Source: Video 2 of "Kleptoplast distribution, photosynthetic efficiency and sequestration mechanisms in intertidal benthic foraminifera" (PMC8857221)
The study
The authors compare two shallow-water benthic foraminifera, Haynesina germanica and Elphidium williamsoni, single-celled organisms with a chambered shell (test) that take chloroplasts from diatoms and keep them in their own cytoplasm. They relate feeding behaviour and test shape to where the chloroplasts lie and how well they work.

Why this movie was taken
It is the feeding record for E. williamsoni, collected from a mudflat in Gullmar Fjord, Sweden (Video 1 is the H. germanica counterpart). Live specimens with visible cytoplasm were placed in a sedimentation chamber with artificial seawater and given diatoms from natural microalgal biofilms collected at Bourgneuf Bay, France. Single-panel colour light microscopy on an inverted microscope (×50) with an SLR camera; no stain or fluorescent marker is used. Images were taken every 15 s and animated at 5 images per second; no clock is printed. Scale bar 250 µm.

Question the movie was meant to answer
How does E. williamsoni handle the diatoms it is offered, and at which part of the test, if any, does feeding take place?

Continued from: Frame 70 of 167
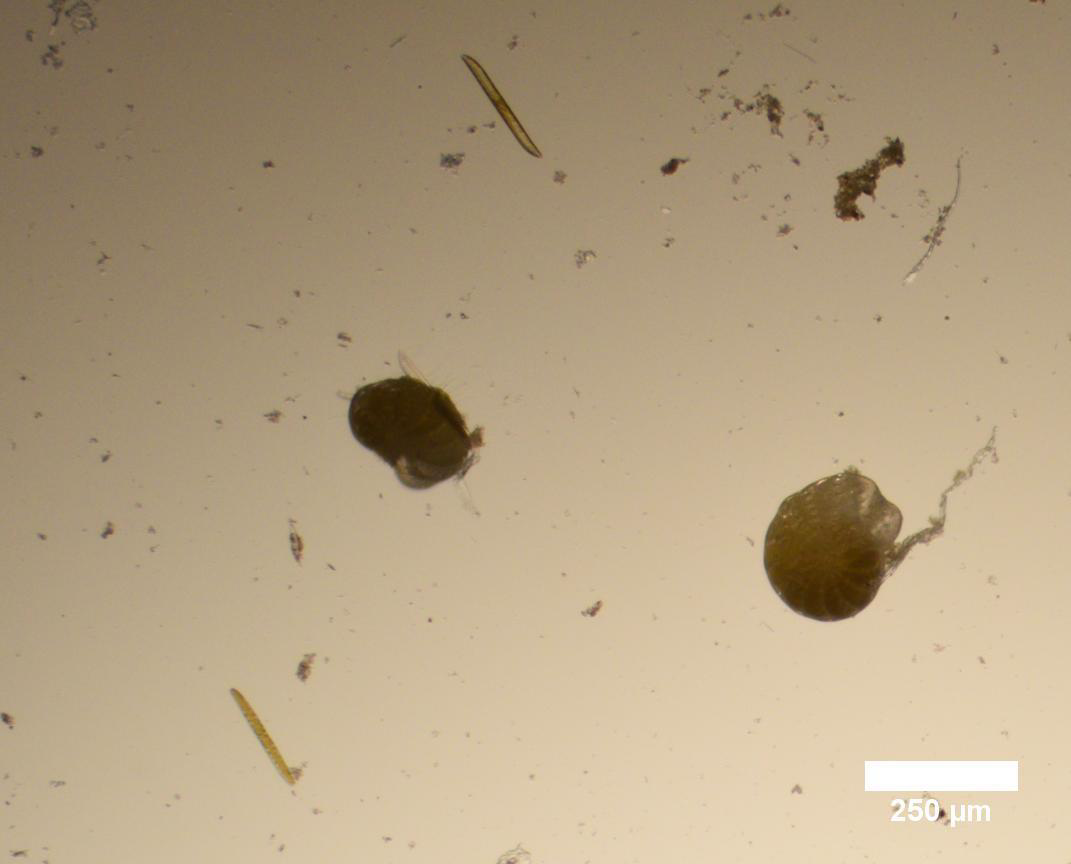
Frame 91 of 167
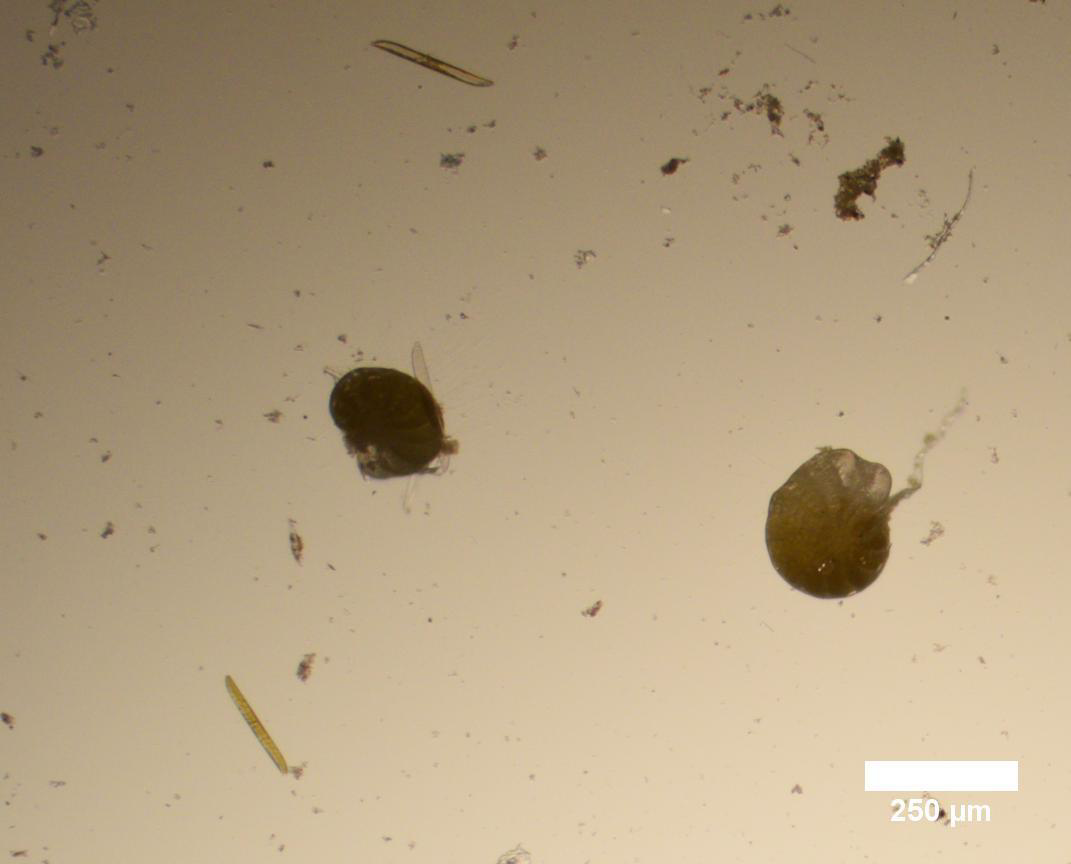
The captured diatom empties. The upper cell settles with it against its margin, net travel only ~40 µm in just over five minutes, and the remaining dark stretch of prey contents shrinks step by step: ~60 µm long at the start, ~50 µm after two minutes, ~30 µm after three, ~25 µm after four, and almost gone at the end. The frustule keeps its shape, turns ~20° with the test as it tips back toward a rounder view, and shows a clear end ~70-80 µm long throughout. Part of the fading could come from the frustule slipping under the test edge, but a pigmented prey seen through the test earlier still cast a dark rod. Removal of the contents through reticulopodia is the likely cause; no plastid is seen crossing into the cell, and the prey lies on the margin away from the pale young chambers.

Small particles gather at the far margin and faint threads fan beside the clear end, so the net remains active there.

The lower cell creeps ~35 µm as its strand drops a clump. The uppermost diatom advances, reverses ~120 µm lengthwise within a minute (~2 µm/s), then turns, good evidence for raphe-driven gliding in a live diatom.

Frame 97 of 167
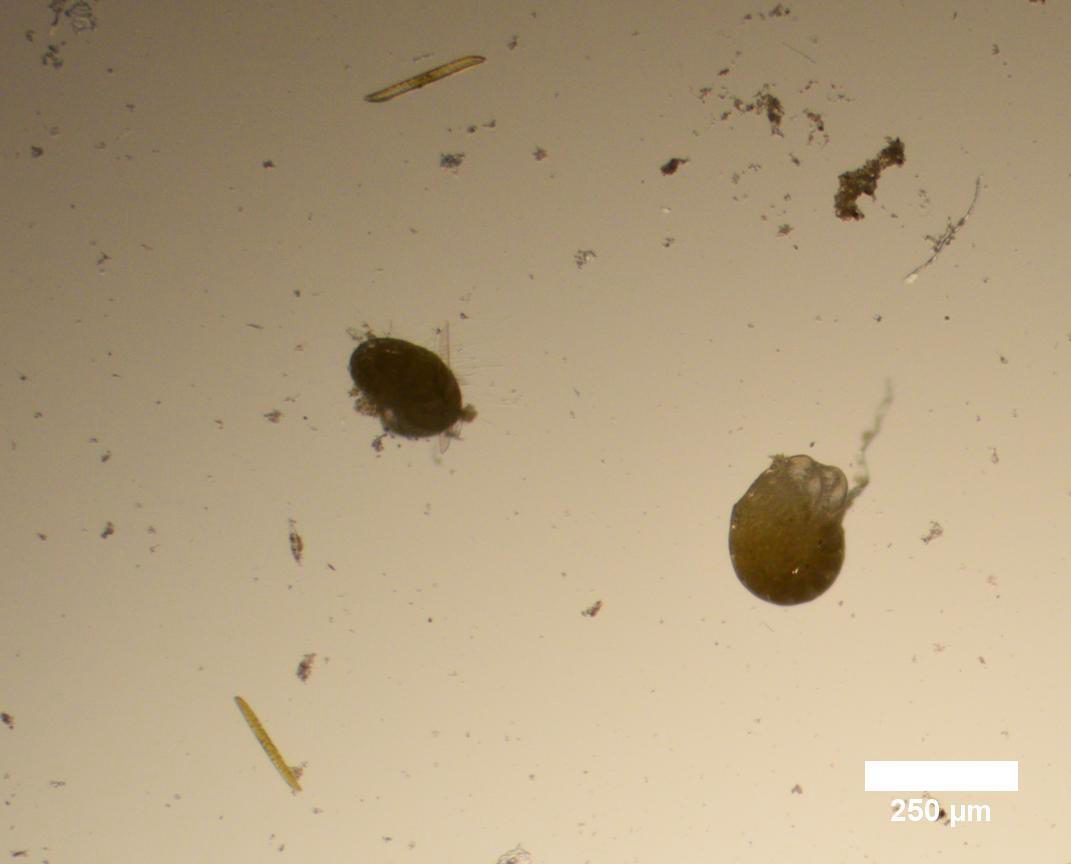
The captured frustule now looks emptied along its whole length, and the upper cell resumes crawling with it. The last trace of its dark stretch disappears in the first 30 s. Clear tips show on opposite margins, in line and ~215 µm apart, so they are the two ends of one frustule, and the part beneath the test casts no dark rod, although the same diatom did so plainly before its contents went. The test advances ~65 µm in 90 s (~0.7 µm/s), and the frustule's leading tip travels nearly as far, whereas earlier the prey stayed put while the test passed over it. Reticulopodia probably still bind it to the test. A fan of fine threads radiates beside this end, and a speck nearby jumps ~30 µm to the tip within 15 s, so the net is still transporting there.

The test tips toward its edge, and the projecting end turns ~15° and narrows, probably as the frustule rolls. The moment of frustule opening and the entry of plastids are not visible.

The lower cell also speeds up, creeping ~65 µm toward its neighbour with its strand in tow. The distant diatom slides ~40 µm lengthwise past stationary debris, good evidence of gliding; the uppermost shuttles, then pivots ~35° in the last 15 s.

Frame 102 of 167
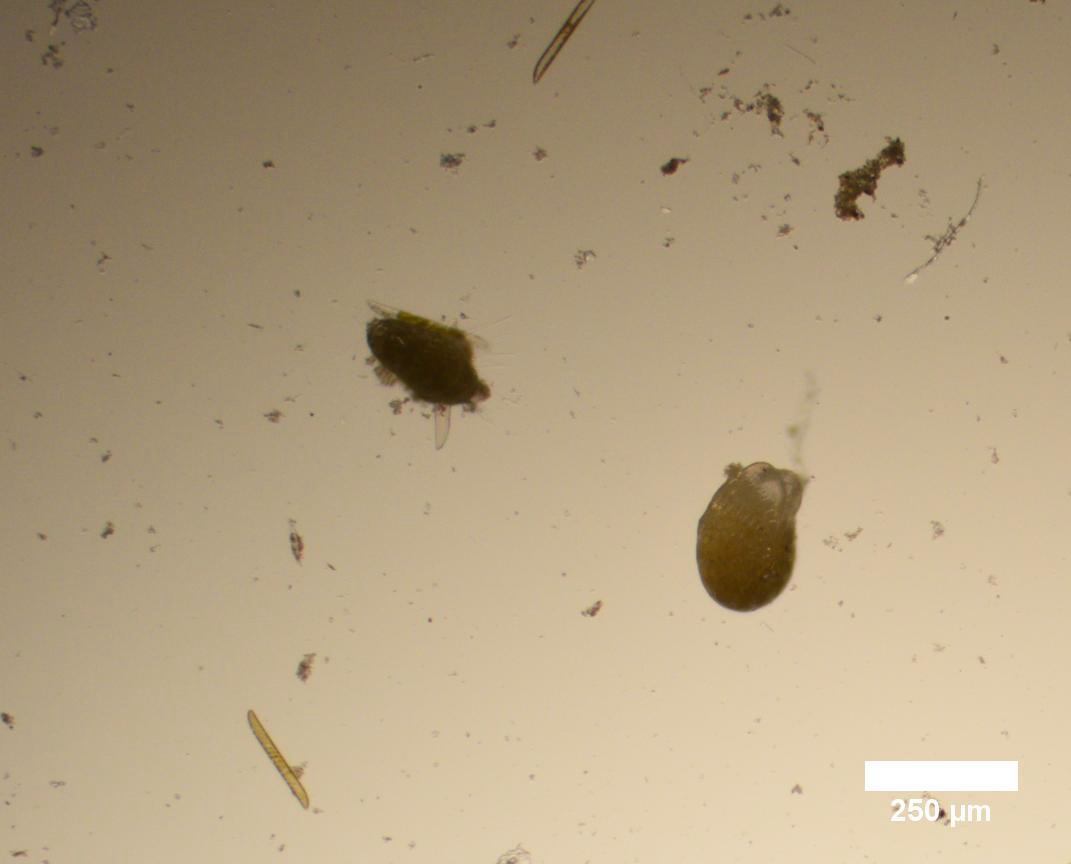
The upper cell keeps hauling and rolling over its emptied prey, and the roll brings the older diatom back into view. Its test advances ~55 µm in 75 s. At first the two clear tips of the captured frustule project from opposite margins, lined up and ~210 µm apart. Both stay put in the dish as the test slides along them, one becoming covered and the other exposed for ~65 µm, so this frustule is gripped against the glass rather than firmly carried. Its covered middle still casts no dark rod through the test, so little pigment can remain there.

In the last 30 s the roll exposes a second frustule along the margin, with bright green contents between clear ends. It matches the older diatom, which was seen edge-on in the same way before the test crossed the prey. Two prey are thus held at once in different states: the captured golden-brown one emptied, the older one still filled. The crossing of plastids into the cell is not visible.

The lower cell creeps ~65 µm toward its neighbour, tipping as its strand trails. The uppermost diatom glides largely out of view, then apparently returns reoriented.

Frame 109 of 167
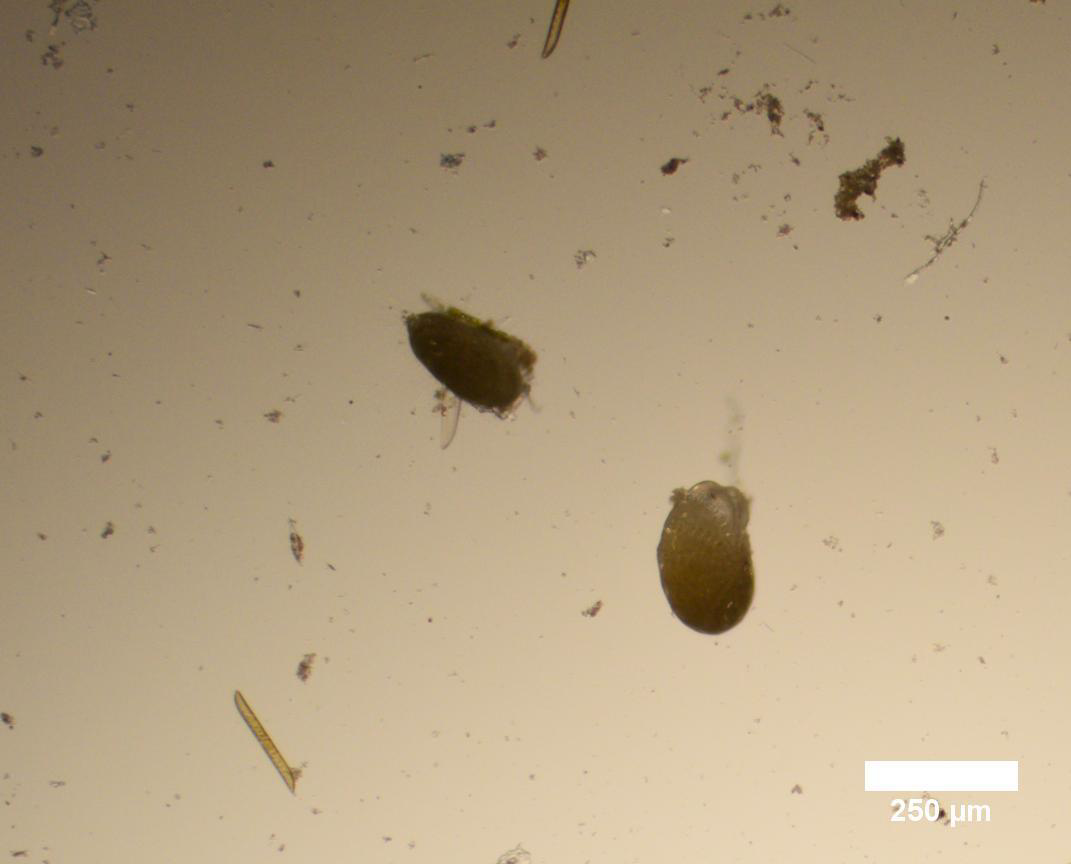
The upper cell pulls itself onward in the direction of its thread fan, handling its two frustules differently. The test advances ~65 µm in 105 s, speeding up from ~0.3 to over 1 µm/s, while the fan ahead fades, probably as threads shorten. The green frustule rides with the test, whereas the clear one's outer tip stays put and its inner part swings ~15° after the cell. This supports two separate diatoms: one bound to the shell, the other gripped by reticulopodia but still held at the glass. Nearby debris is also dragged along. The clear end remains empty-looking, but the frustule's middle is hidden and no plastid transfer is visible.

The lower cell moves ~75 µm, fastest midway as its test narrows and tips, and tows its strand. With both cells moving, their gap closes by ~95 µm; attraction need not be involved.

The uppermost diatom withdraws, returns at ≥5 µm/s and retreats again, confirming that it is alive and gliding.

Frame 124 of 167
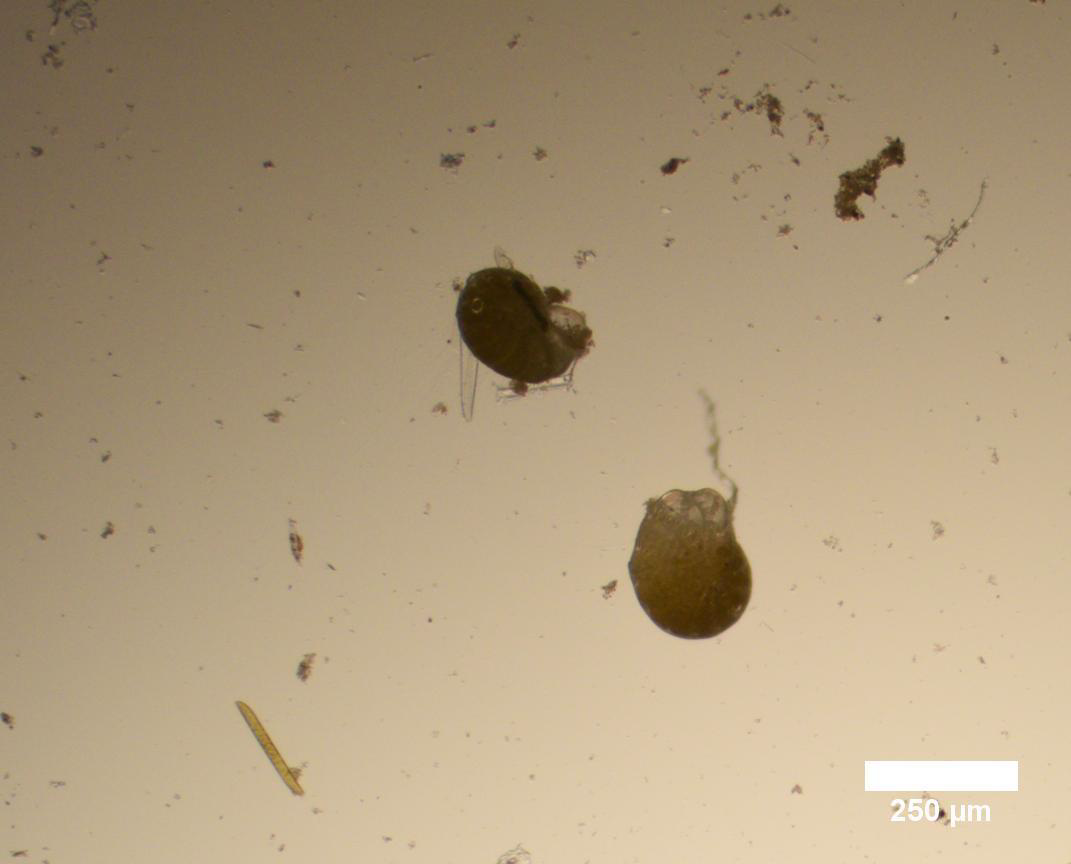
The upper cell rolls back toward its flat side, showing that the dark rod on the test and the bright green frustule are the same older diatom. Its green contents, seen along the margin at first, turn into a dark rod across the test face within about two minutes, keeping a clear end outside. The rod, ~105 µm long, runs to the notch beside the pale young chambers, so this prey is held near the apertural region and still contains material.

The test travels ~95 µm in just under four minutes, almost half of it in the first 30 s. The captured frustule is now towed: its tip follows by ~60 µm while ~130 µm becomes exposed, up from ~80. All of it is clear, more than half its length, which confirms directly that most of this diatom has been emptied, with the outline still intact. Where its plastids went is not visible.

The lower cell also tips flatter and reverses course, its strand still attached beside pale young chambers. A free debris clump near its side margin starts to edge toward it, probably on unseen threads, but it takes no prey.

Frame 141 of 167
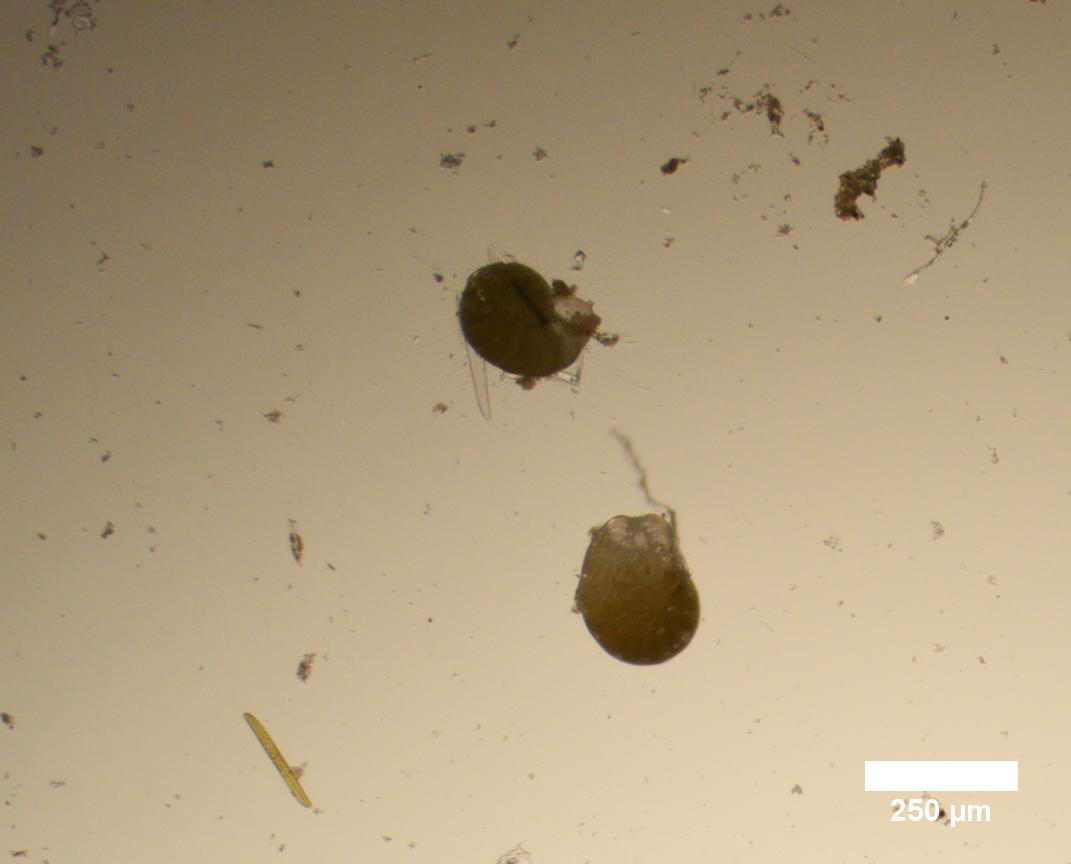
The upper cell pauses and keeps working its catch: its test shifts only ~20 µm in just over four minutes, yet faint reticulopodial threads now radiate from several sides. A dark clump beside the young chambers and another on the opposite margin move ~20-30 µm outward, fitting the two-way transport known along reticulopodia, though passive slipping is possible. The clear frustule swings ~10° with its exposed length unchanged and still looks empty. The older diatom's dark rod persists near the young chambers, so complete emptying is not supported and no plastid transfer is visible.

The lower cell's net also gathers material. A free clump comes ~40 µm to its side margin within 45 s, well away from the young chambers, and stays there. The cell then reverses and creeps ~120 µm, reaching ~1 µm/s at the end, towing clump and strand. It takes no diatom.

The distant diatom pales and recovers while sliding ~25 µm lengthwise past nearly stationary debris, again fitting gliding with rolling.

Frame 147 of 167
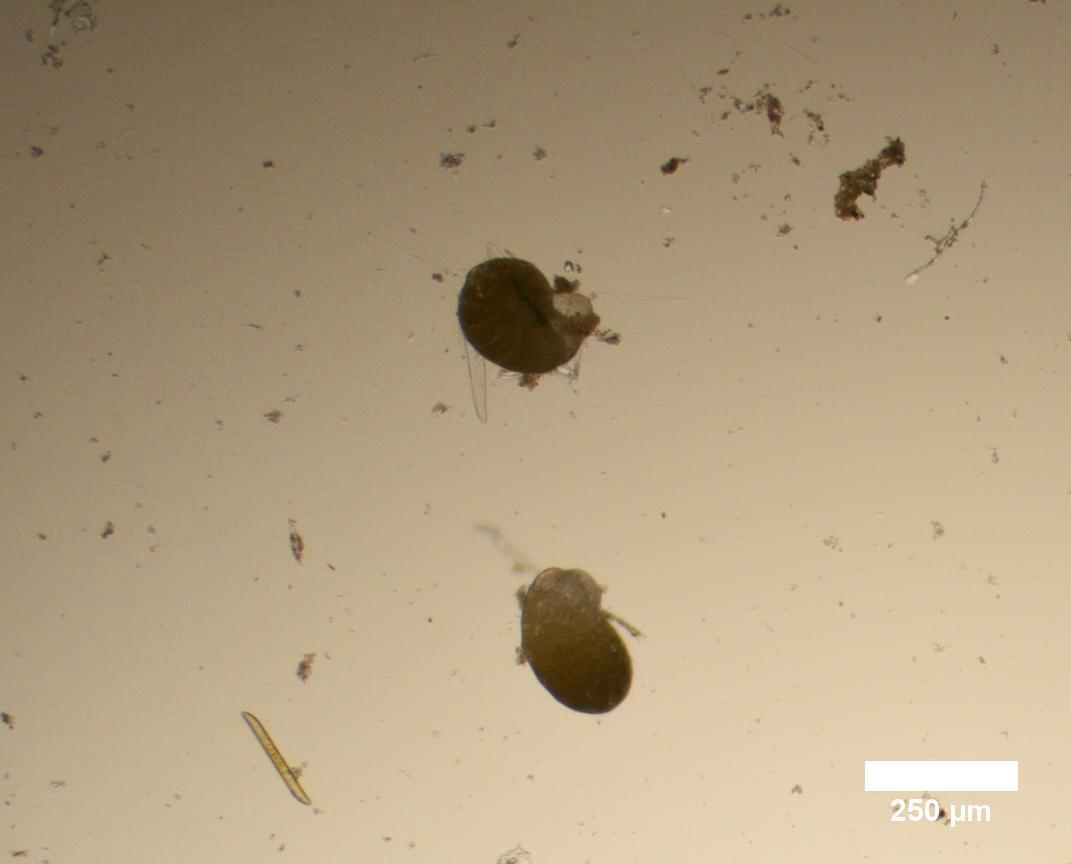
The lower cell is now the active one, crawling ~130 µm in 90 s (~1.5 µm/s). That is within the speed range of the upper cell's movements, so probably the same reticulopodial hauling on the glass, though no threads are resolved beneath it. The cell moves away from its neighbour, its pigment-filled chambers leading and pale young ones trailing. The test narrows and turns as it tips toward its edge. Part of the debris lying along its margin swings free as a short spur, the long strand is towed, and a dark grain by the young chambers stays where it was, so binding of debris is selective or loose. The route shortens its distance to the distant diatom, but ~500 µm remains and prey sensing is not shown.

The upper cell stays nearly in place, with a thread ~140 µm long reaching out from its young-chamber side. Its clear frustule is unchanged, but the older diatom's dark rod begins to look thinner and fainter toward its outer end, away from the notch. The test has hardly moved, so its contents may be starting to leave; the change is still slight.

The distant diatom glides ~20 µm lengthwise and back.

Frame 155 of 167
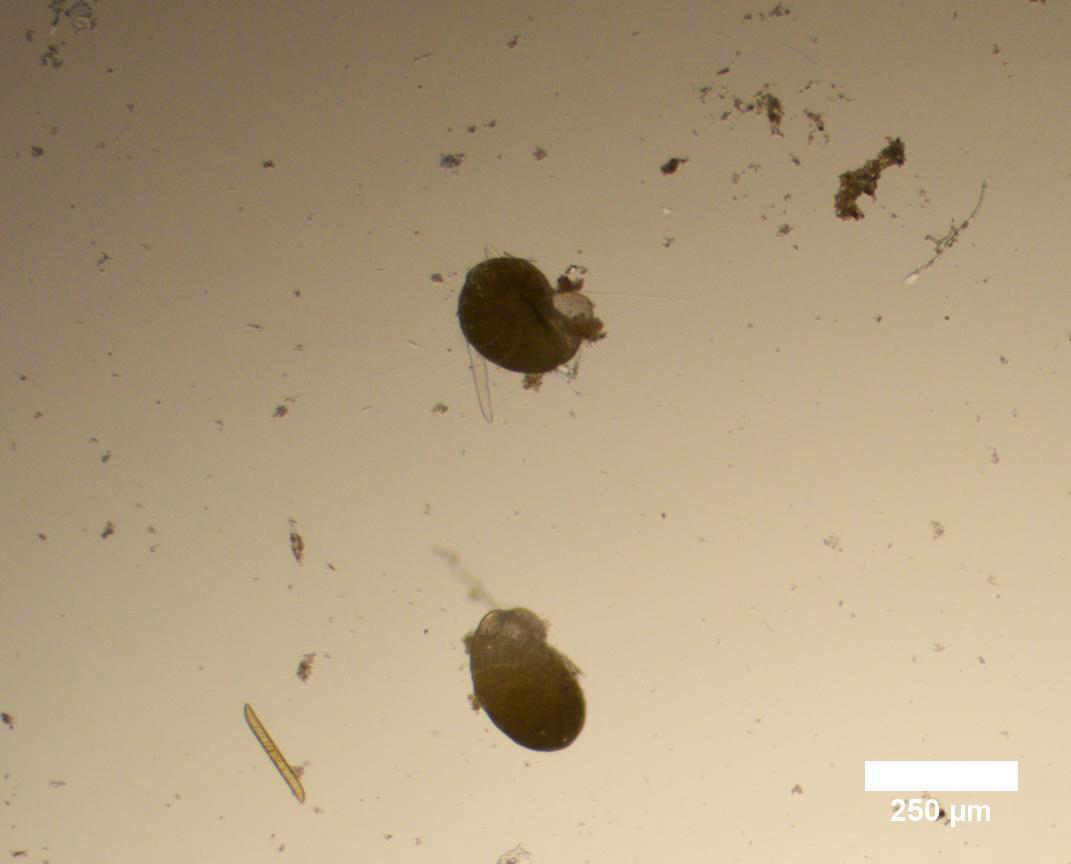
The older diatom held at the upper cell's notch is losing its dark contents. The cell itself stays anchored, moving only a few micrometres, yet the rod's outer half fades until mainly the part nearest the young chambers stands out. The test outline hardly changes, so tilt is an unlikely full explanation; contents are probably moving toward the notch or leaving the frustule, though none is seen crossing into the shell. The clear frustule swings only slightly.

The net works on meanwhile. The thread from the young-chamber side is sharper and reaches ~180 µm, while a dark clump beside those chambers returns ~20 µm to the test, reversing its earlier outward shift. A speck ~325 µm away on the opposite side edges ~13 µm toward the cell, possibly along an unseen thread.

The lower cell keeps hauling itself steadily over the glass, covering ~100 µm in two minutes (~0.85 µm/s, slower than before). Its pigmented chambers still lead, with the pale young chambers and long strand behind. The debris spur folds back against the test late in the interval. The distant diatom is now ~100 µm closer, but the cell's path does not point straight at it, so prey sensing remains unsupported; that diatom looks fully pigmented for part of the time, consistent with rolling.

